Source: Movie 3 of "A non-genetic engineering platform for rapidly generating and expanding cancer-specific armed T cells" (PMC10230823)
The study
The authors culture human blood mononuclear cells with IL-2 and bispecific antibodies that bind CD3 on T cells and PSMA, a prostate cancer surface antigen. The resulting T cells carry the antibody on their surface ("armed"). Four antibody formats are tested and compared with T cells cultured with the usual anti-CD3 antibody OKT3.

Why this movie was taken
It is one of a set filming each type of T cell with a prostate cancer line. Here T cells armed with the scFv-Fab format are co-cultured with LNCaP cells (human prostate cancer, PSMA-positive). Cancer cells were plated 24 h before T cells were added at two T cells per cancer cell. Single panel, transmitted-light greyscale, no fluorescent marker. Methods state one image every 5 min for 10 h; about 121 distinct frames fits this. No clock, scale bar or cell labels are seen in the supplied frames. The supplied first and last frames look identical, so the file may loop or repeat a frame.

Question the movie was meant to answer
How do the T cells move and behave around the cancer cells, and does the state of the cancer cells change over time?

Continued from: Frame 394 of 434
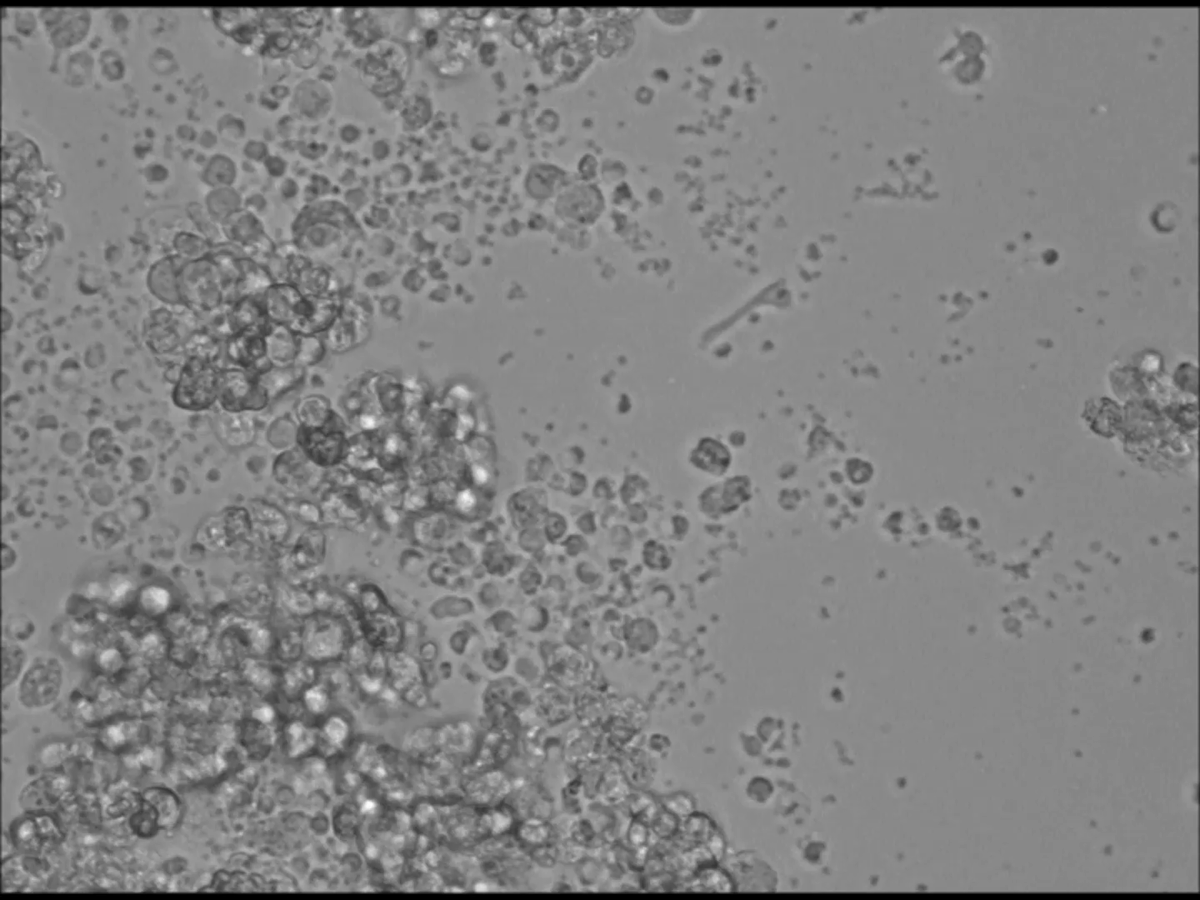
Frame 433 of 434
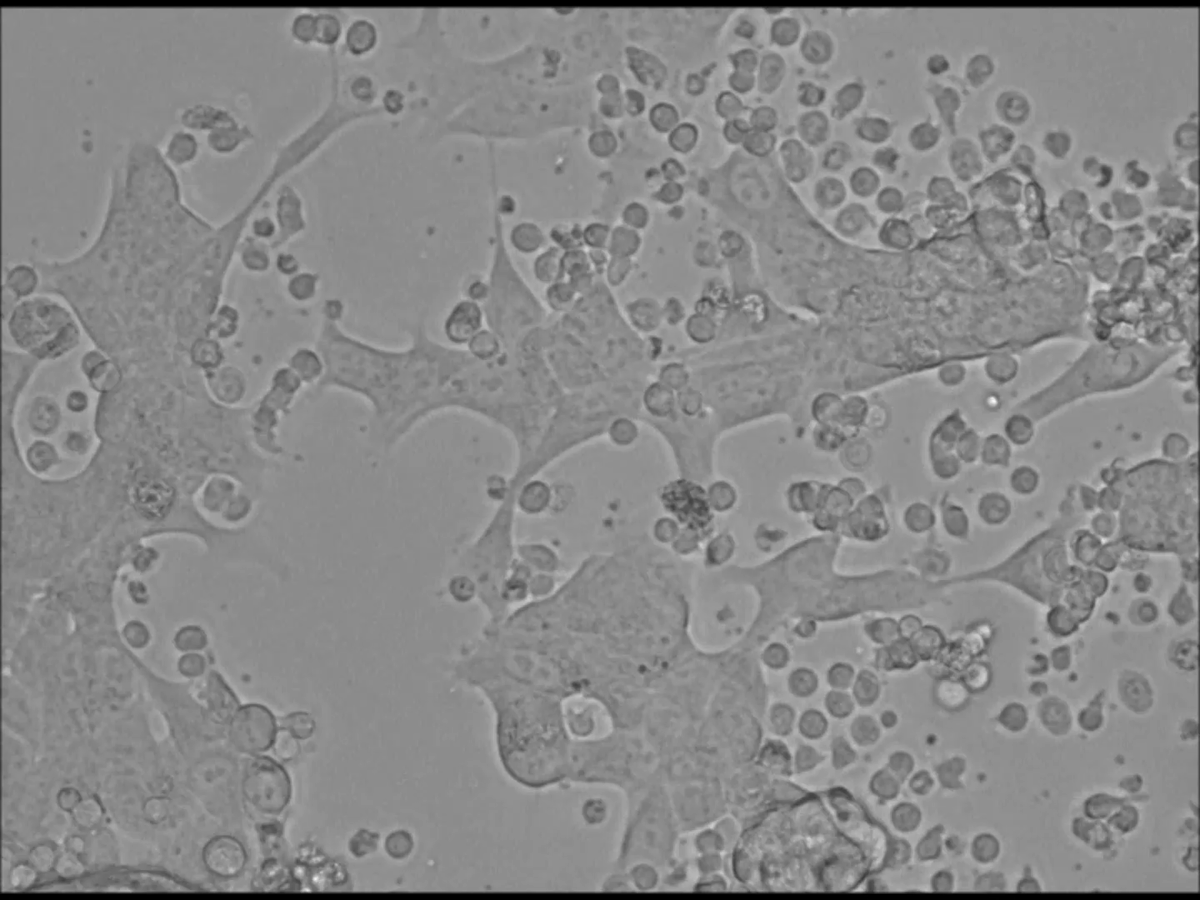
The spread LNCaP layer has not recovered: the current frame repeats the opening scene, down to the granular body on its process, so the movie has looped. The true late state comes just before it, with LNCaP cells and T cells packed into loose spheroids over a bed of small cells and debris, and no clearly spread target cell left.

In those last 50 min or so, the central cluster mostly stays beside the heap and balled left sheet, then moves away within about 10 min, again showing weak adhesion. The right-edge aggregate drifts inward until it lies beside the cluster, and the elongated body tumbles, both fitting fluid drift. The balled sheet stays near its place without respreading.

Set against the start, this fits bispecific-armed T cells docking, clustering and driving LNCaP cells to round, swell, fragment and detach. Without a death marker or an LNCaP-only control here, neither the fraction killed nor the antibody's role can be measured.

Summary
Bispecific-armed T cells can bridge their own CD3 to PSMA on LNCaP cells, which in other systems triggers local granule release. At the start (frame 1), LNCaP cells form spread, joined sheets with scattered, mostly round T cells; some granular and swollen bodies are already present. At one image every 5 min, a T cell group docks on one LNCaP cell within 15 min, and that cell fades to a granular ghost by about 30 min (frame 23). T cells cluster on sheet edges by about 1.3 h (frame 55), and nearby LNCaP cells narrow or balloon. By 2.5–4 h (frames 109–163), sheets thin, fray and the central one collapses into a knot. By 5 h (frame 217), much of the layer is gone and LNCaP–T cell heaps swing on weak attachments, although one cell near the top has probably just divided. Both daughters break into small bodies near 6 h (frames 253–260), when the lower sheet also balls up. The left sheet balls up near 7.6 h (frame 329), and the lens-shaped cell rounds near 7.75 h (frame 336), then vacuolates. Thereafter loose spheroids drift, touch and separate. No clearly spread LNCaP cell remains before the movie loops to its opening scene (frame 433).

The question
The movie answers this partly. LNCaP cells clearly change state: they are spread at frame 1, patchily retracted by 217, with few spread cells at 307 and almost none after 347. They round, swell, vacuolate, fragment and detach, and none is seen to respread. T cells gather on LNCaP edges early (frames 1–55) and stay in dense aggregates. Their individual searching, docking time and serial killing cannot be measured reliably, because cells are unlabelled, and later mass movements look fluid-driven. Frame 433 repeats frame 1, so it is not recovery. There is no death marker. The companion films are an uncertain control: in the one labelled unarmed T cells with LNCaP most targets stay spread, but they look unlike the targets here, whereas the film labelled unarmed T cells with PC-3 has look-alike sheets that retract more slowly, still partly spread at 8 h and mostly lost by 10 h. Killing by these armed T cells is therefore likely, but its efficiency and PSMA dependence cannot be measured.

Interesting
First, targets seem to die in more than one way. One becomes a flat ghost without rounding (frames 12–30). The former lens-shaped cell swells and keeps its outline for about 50 min before a lumpy body replaces it (336–376). Two daughter cells break into small bodies 10 min apart (253–260). Rupture, slow membrane injury and apoptosis could each be involved. I am fairly sure of the shapes, unsure of the pathways. Propidium iodide, caspase-3 and gasdermin E cleavage, with perforin blockade, would test it.

Second, detachment may precede death: many packed cells keep smooth outlines (307, 347). Cells lost from the dish might survive, which would matter for adhesion-based killing assays. Detachment is clear; viability is unknown, and some intact cells are T cells. Live/dead dyes and replating of labelled LNCaP cells would test it, with an LNCaP-only control for flow.

Third, targets fail at very different times, the first within about 30 min and others after nearly 8 h, and one could still divide with a probable T cell on it (210–217). PSMA level, T cell access or accumulated hits, as proposed for other killer T cells (PMC7386628), could explain this. The staggering is clear; the cause is a guess. PSMA labelling, tracked T cell contacts and calcium reporters would separate these.

